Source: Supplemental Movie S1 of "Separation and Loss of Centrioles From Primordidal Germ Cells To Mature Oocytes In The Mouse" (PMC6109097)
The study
The authors use fluorescently tagged centrin-2 (CETN2), a centriole protein, to trace centrioles from fetal germ cells to mature mouse oocytes, and compare them with the pericentriolar material (PCM), which organises microtubules. Most of the work is on fixed cells; live imaging was added to check that the CETN2 foci are not a fixation artefact.

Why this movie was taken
It is part of the live imaging of meiotic maturation. One living oocyte expresses mCherry-Plk4 (magenta), used as a PCM marker, and tagged CETN2 (green). The movie caption says GFP-CETN2; the related figure describes mCherry-Plk4 transgenic oocytes injected with Venus-CETN2 cRNA, so the exact tag is unsure. Oocytes were held in prophase I with milrinone, then released into drug-free medium. Single merged-colour panel, spinning disk confocal, 40x objective, 37 °C. Stated time step 1 h, 17 frames; no clock or scale bar seen in the supplied first and last frames, and whether frames are projections is not stated.

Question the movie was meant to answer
Where are the CETN2 foci during meiotic maturation, and how do they relate to the Plk4-labelled PCM over time?

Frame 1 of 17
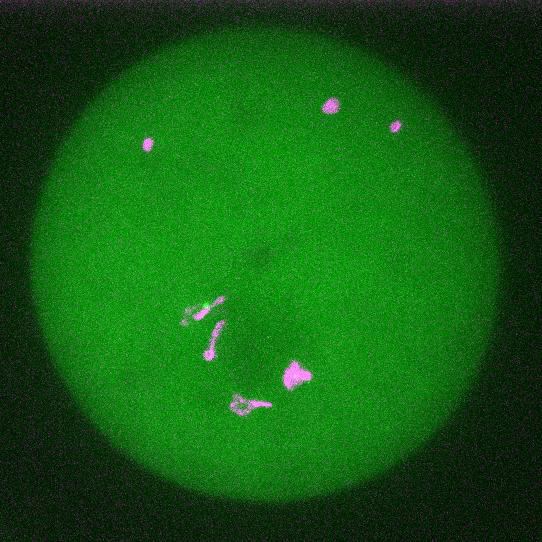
This is a fully grown mouse oocyte at or near its exit from prophase I arrest. Mouse oocytes lose their intact centrioles during development, so their meiotic spindle is built by many acentriolar microtubule-organising centres (MTOCs), made of PCM. In other work, release from milrinone lets cAMP fall and CDK1 activate; the nuclear envelope breaks down, and the MTOCs stretch, fragment and gather into two spindle poles before the first polar body is extruded. The experiment asks whether CETN2 foci, possible centriole remnants, persist through this and stay with the PCM.

Here mCherry-Plk4 marks four large PCM bodies around a CETN2-poor, off-centre region, probably the nucleus or its recently opened remains. Three of them are drawn into ribbons or frayed, ring-ended shapes, while one remains compact. That resembles the MTOC stretching along the nuclear envelope described around breakdown, where PLK1 loosens the PCM and dynein pulls on it (PMC4501430). The tag itself may add to it: Plk4 is overexpressed here, and in other work mCherry-Plk4 transgenic oocytes carry several thread-like perinuclear MTOCs already in prophase I, where controls have one main globular one (PMC6168266). No sharp nuclear boundary is visible, so the exact stage is uncertain. Three smaller PCM bodies lie far out in the cytoplasm.

Most CETN2 is diffuse, as expected for an overexpressed soluble protein, and could hide weak foci. One distinct focus sits on a stretched perinuclear PCM body; the isolated cytoplasmic body in the close-up shows none.

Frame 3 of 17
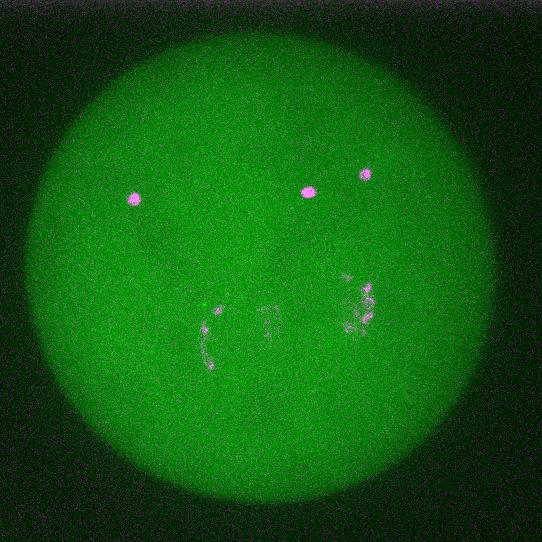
Over about two hours, the oocyte breaks its perinuclear PCM into many smaller MTOCs. The compact mCherry-Plk4 mass first frays along its length and then becomes a scattered cluster, while PCM on the opposite side thins into a beaded strand and a faint patch lies between them. The CETN2-poor region also fills in, so the nuclear envelope has probably opened. In other work, the motor KIF11 pulls MTOCs apart after breakdown, giving pieces that can be sorted to two poles. These two groups could be early sorting, but no spindle is labelled.

The cytoplasmic PCM bodies stay compact and bright, so bleaching alone does not explain the dimmer perinuclear PCM, though focus may contribute. They lie closer to the perinuclear PCM now, perhaps drawn in along microtubules, although oocyte rolling could add to this.

One small CETN2 focus, probably the earlier one, now lies beside a PCM fragment without overlapping it. Its association with PCM may therefore be loose, or the first overlap was chance.

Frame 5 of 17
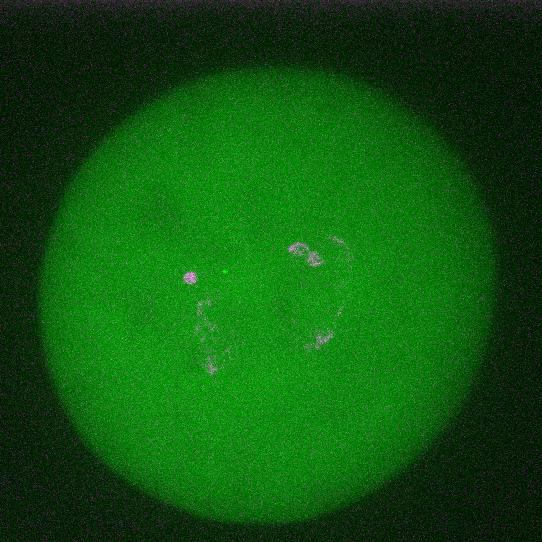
The oocyte draws its cytoplasmic MTOCs into the region where the spindle will form, and their PCM begins to loosen there. Most of the inward movement comes in the second hour. One compact mCherry-Plk4 body ends beside the perinuclear PCM, while two frayed, ring-like bodies on the other side are probably the other two arrivals. In other work, dynein carries such MTOCs inward along microtubules. Their opening only near the spindle region suggests that fragmentation depends partly on local factors, perhaps microtubule forces or kinases near the chromosomes.

The older perinuclear PCM spreads into finer pieces along two broad, facing arcs, with a clump in each. This weakens my earlier idea of sorting: these are not yet compact poles, and the PCM may still follow the former nuclear edge.

The CETN2 focus persists and still shows no Plk4 overlap. It lies about 1 µm from faint PCM specks after the first hour and 4–5 µm clear of any PCM after the second, if the oocyte is about 75 µm across, as is typical. If it is a centriole remnant, the PCM does not hold it firmly.

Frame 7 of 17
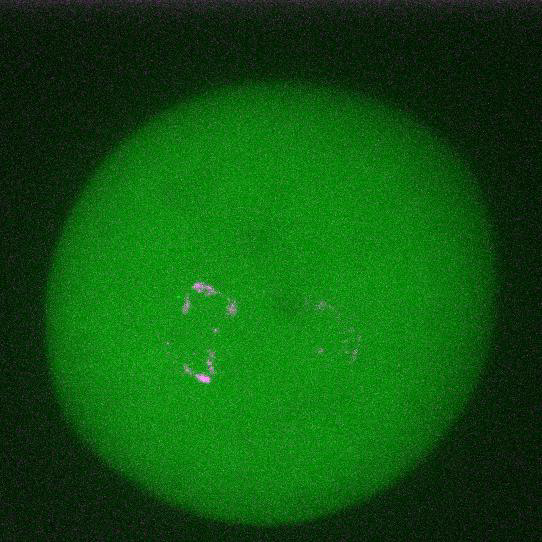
The last compact cytoplasmic MTOC comes apart as it joins the spindle region, and the oocyte's PCM now lies in two separated groups. Within the first hour, this mCherry-Plk4 body opens into a frayed ring trailing fragments. An hour later, short bars and dots outline one broad group, with the brightest clumps at its two ends. The ring-like bodies on the opposite side thin into a streak, then faint dots, though part of that group may have left focus. This supports local loosening of PCM near the spindle.

The clear gap between groups revives the sorting idea I had weakened. They could be broad, still unfocused poles of a barrel-shaped spindle, with one seen obliquely as a ring; in other work, KIF11 pushes MTOCs outward before they gather. Neither spindle nor chromosomes are labelled, so this remains a guess.

A dimmer CETN2 focus, probably the same one, now sits just outside the brighter group, close to a PCM fragment without clear overlap. It may be drawn along with the PCM without being embedded in it.

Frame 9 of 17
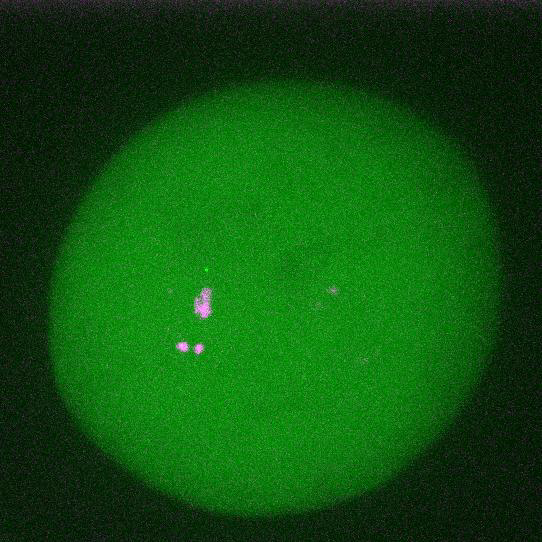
The oocyte now gathers its scattered MTOC fragments into fewer, denser bodies, as expected when broad spindle poles focus. In the first hour the fine mCherry-Plk4 dots of the brighter group merge into four clumps; by the second, one large, uneven mass and two compact bodies lie closer together. In other work, dynein and NuMA draw MTOCs together at the poles, and clustering follows the earlier fragmentation.

This strengthens the two-pole reading. If this oocyte is about 75 µm across, as is typical, the groups lie roughly 20 µm apart, plausible for a meiosis I spindle. The opposite group condenses briefly into two weak clumps, then leaves only faint dots; its pole may hold less PCM or have left focus.

The CETN2 focus, probably the same one, shifts around the group's edge, lying against a clump at mid-interval and then a few micrometres outside it. It brightens, possibly by returning to focus. It seems to follow this pole without joining the merging PCM.

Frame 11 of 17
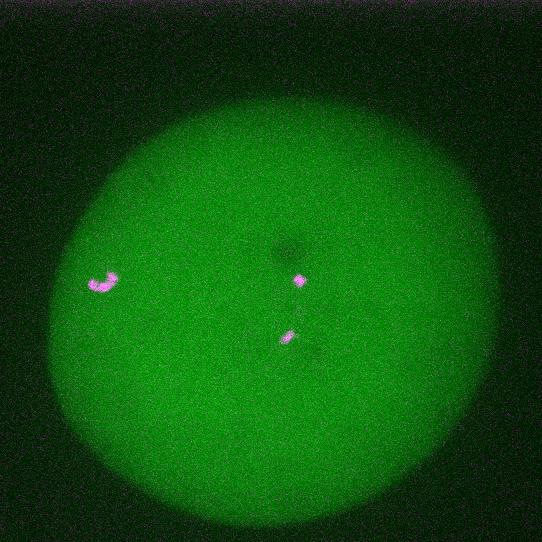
The oocyte probably moves its meiosis I spindle toward the cortex, preparing an asymmetric division. In the first hour the stronger mCherry-Plk4 group shifts about 15 µm outward, assuming the usual oocyte diameter, and then stays roughly 8 µm beneath the surface. The inner pole reappears about 10 µm farther the same way, as if the whole spindle had moved. The leading pole doubles its distance from the oocyte centre, which rolling alone would not do within a single focal plane. In other work, actin nucleated by formin-2 and ARP2/3 drives spindle migration; neither actin nor spindle is labelled here.

In the second hour, the leading pole's PCM pieces condense into one curved body, while the inner pole's two bodies draw closer. The inner pole's bright return suggests its earlier weakness was mainly focus, not scarce PCM as I had allowed. The poles end roughly 30 µm apart, from spindle lengthening or a flatter tilt; without chromosomes, anaphase cannot be judged.

The CETN2 focus, probably the same one, first lies between the leading pole and the cortex, moving with that pole but outside its PCM. It then fades to a barely detectable spot, probably through defocus. That spot lies within 3 µm of the surface but farther from the PCM, about 6 µm instead of 4.

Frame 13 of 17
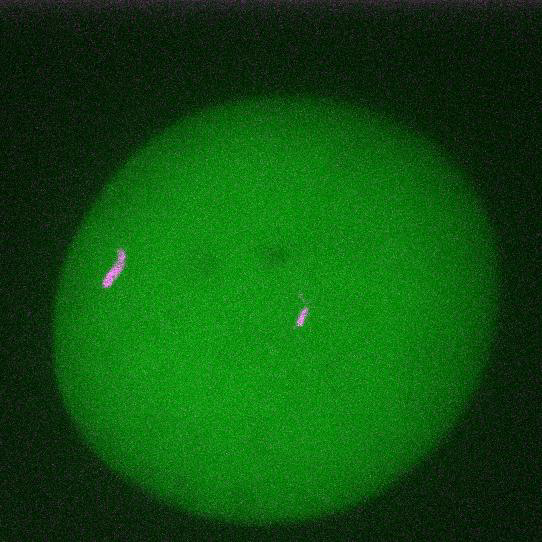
The oocyte now holds its spindle beneath the cortex without dividing. Over two hours the poles stay roughly 30 µm apart and the leading pole comes no closer to the surface, about 8 µm away, so spindle migration has probably paused or finished. The stable spacing argues against ongoing anaphase elongation, and no cleavage furrow or polar body is visible. In other work, Plk4-overexpressing oocytes linger in meiosis I, most probably under the spindle assembly checkpoint (PMC6168266); nothing here reports that checkpoint.

The leading pole's mCherry-Plk4 body first compacts into an oval, then appears as a bar; at the inner pole, one of the two bodies shrinks to faint specks and a single short bar remains. The missing body may have left the focal plane or merged, and this view cannot tell which. Both bars lie nearly across the pole-to-pole axis, as expected for broad, flat acentriolar poles seen edge-on.

A small CETN2 focus, probably the same one, brightens midway at the cortex, about 10 µm clear of the leading PCM. An hour later a barely detectable spot, probably this focus, lies about 5 µm farther along the surface. It has left the pole while the pole stayed put, so the PCM does not hold it; flow or turning of the cortical cytoplasm could have carried it.

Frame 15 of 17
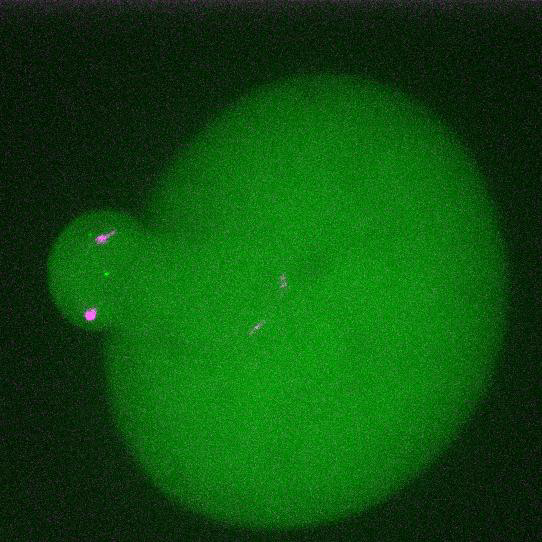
The oocyte completes the visible asymmetric part of meiosis I, pushing out a first polar body within the last hour. An hour earlier it was still round, with both poles in place. In other work, APC/C activation destroys cyclin B and securin, homologous chromosomes separate, and an actomyosin ring pinches around the cortical end of the spindle. Here the polar body, about 20 µm wide, still joins the oocyte broadly, so cytokinesis may be unfinished. Extrusion comes 12–14 h after the nuclear region filled in, later than the averages of about 9 h in control and 11 h in Plk4-overexpressing oocytes elsewhere (PMC6168266); the tag or the imaging may have slowed meiosis.

The polar body takes the leading pole's PCM, now two mCherry-Plk4 bodies at opposite sides, while the oocyte keeps two thin, faint streaks where the inner pole's two clear bodies lay an hour earlier. The leading pole may have opened as spindle forces changed in anaphase, or two pieces that lay in line are now seen apart.

A CETN2 focus stayed faintly at the cortex before extrusion, about 9 µm from the PCM. The polar body now contains a bright focus between its PCM bodies and a weaker one beside one of them, neither overlapping Plk4. One is probably the earlier focus, expelled with this pole; the other's origin is unclear.

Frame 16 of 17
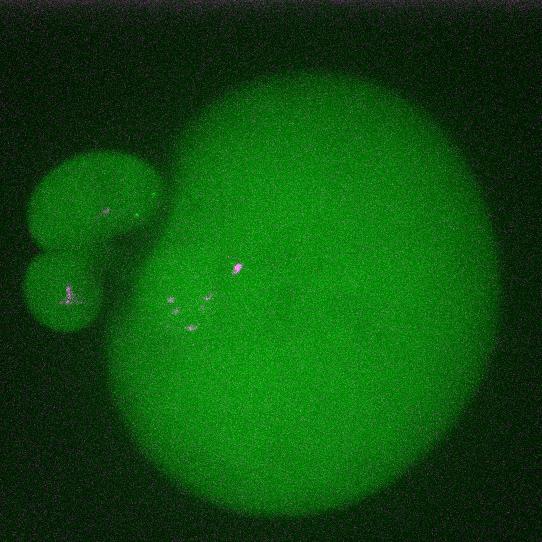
The oocyte has now separated from its polar body in this plane, and its remaining PCM is probably beginning to build the meiosis II spindle. A clear gap replaces the broad connection, although a midbody bridge could lie out of view. The two thin mCherry-Plk4 streaks give way to one bright body and about five weaker fragments, several lying nearer the cortex beside the polar body. In other work, CDK1 activity rises again without an interphase and MTOCs regroup around the retained chromosomes; here neither spindle nor chromosomes are labelled.

The polar body is now constricted into two unequal lobes, one with a faint PCM spot, the other with a frayed, T-shaped body. Its two PCM bodies may have been partitioned between lobes, but division and fragmentation cannot be distinguished. The balance of visible PCM has reversed: the oocyte's signal has roughly doubled while the polar body's has fallen to about a third, so the oocyte's faintness at extrusion was brief or partly a focus effect.

Two CETN2 foci, probably the same pair, lie in the larger lobe near its oocyte-facing edge, roughly 4 µm apart and clear of Plk4. In the oocyte, one weak CETN2 spot lies about 1 µm from the brightest PCM body; it could be a retained focus or an edge effect of that bright body, so expulsion of every focus is not established.

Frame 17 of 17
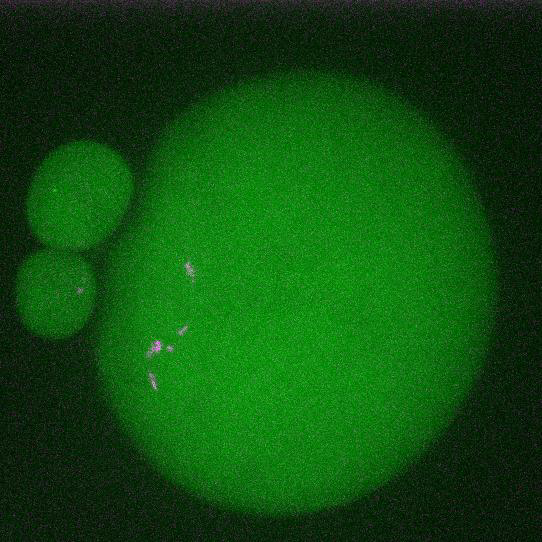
The oocyte is probably arranging its MTOCs into a metaphase II spindle beneath the cortex. The mCherry-Plk4 bodies now form two sets about 14 µm apart, one elongated body and a cluster of four or so short pieces, spread roughly along the surface facing the polar body. An hour earlier, the bright body lay deeper than the fragments. In other work, the mouse metaphase II spindle settles parallel to the cortex, held there by actin, so these sets could be its early poles, though oocyte rolling could also change their arrangement.

The polar body's two lobes round up, to about 17 and 13 µm across, and meet at a distinct boundary, which suggests further separation, by division or fragmentation. Their combined volume, taken as spheroids, roughly matches the single polar body first extruded, so they are probably parts of it, not a second extrusion. Only one faint PCM spot remains visible, in the smaller lobe; the T-shaped body has dispersed or left focus.

One CETN2 focus remains distinct, in the larger lobe on the side away from the oocyte and without Plk4. Lobe rotation could have carried it there; its partner is not visible. The oocyte now shows no distinct focus, not even the weak spot of an hour earlier, which fits expulsion but cannot prove it.

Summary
A mouse oocyte without intact centrioles builds its spindle poles from many MTOCs, whose PCM is marked here by mCherry-Plk4. At 0 h, four PCM bodies surround the probable nuclear region, most already stretched, and three compact ones lie in the cytoplasm. The CETN2-poor nuclear region fills in within the first hour, probably at nuclear envelope breakdown, and by 2 h the perinuclear PCM has fragmented. From 0 to 6 h the cytoplasmic MTOCs move inward, fraying only near the forming spindle. By 6–8 h the PCM lies in two groups and regathers into fewer, denser bodies. By 9 h one group lies about 8 µm beneath the cortex, probably through actin-driven spindle migration, and it stays there until 13 h.

The polar body appears between 13 and 14 h, taking the cortical PCM. By 15 h it looks separate and is already constricted into two lobes, which round up by 16 h. By then the oocyte's remaining PCM forms two sets near the surface, probably early meiosis II poles. Spindle, chromosomes and nuclear envelope are unlabelled, so these stages are inferred from PCM and cell shape. Plk4 overexpression itself causes early MTOC fragmentation and slows meiosis I (PMC6168266), so the timing may not be that of an untreated oocyte.

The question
The movie answers this partly. One CETN2 focus overlaps perinuclear PCM at the start (frame 1), but lies 1–5 µm clear of it in frames 2–6. A similar focus stays within 3 µm of one PCM group in frames 7–9 and moves with the cortical pole in frame 10. It then leaves the pole along the cortex, about 6 µm from the PCM in frame 11 and 10 µm in frames 12–14, barely detectable in frames 11 and 13. The polar body holds two foci in frames 15–16 and one in frame 17, all without Plk4 overlap.

CETN2 can therefore form foci in a living oocyte, separate from most PCM. The study's two companion oocytes agree: up to three or four foci are marked at once, some on or beside PCM and one far out in the cytoplasm, with fewer or none in other frames. Hourly sampling, uncertain focal depth and bright diffuse CETN2 prevent certain tracking, and three oocytes cannot show what is typical.

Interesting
1. Cytoplasmic MTOCs stay compact until they reach the spindle region, then open into frayed rings (frames 1–7). A local signal or microtubule pulling may loosen their PCM. Confidence is moderate, since timing alone could explain it. Imaging every few minutes with a microtubule label, while inhibiting PLK1, Aurora A or dynein, would help separate these causes.

2. At polar body extrusion, the expelled PCM is about four times brighter in total than the oocyte's (frame 15), but within an hour the balance reverses, and by frame 17 almost none is visible in the polar body. The oocyte may rebuild its PCM for meiosis II while the polar body's disperses. Confidence is low to moderate, because depth could contribute. Full z-stacks measuring total Plk4, with pericentrin as a second PCM marker, would test this.

3. The polar body shows two CETN2 foci where at most one was distinct before (frames 15–16). A second that had been out of focus is the simpler reading, because foci come and go from view in the companion oocytes, but splitting is possible. Whether expulsion is biased is open: a weak spot beside oocyte PCM in frame 16 could be a retained focus. Confidence is low. Tracking photoconvertible CETN2 in 3D across many oocytes, followed by correlative electron microscopy, would reveal their origin and structure.

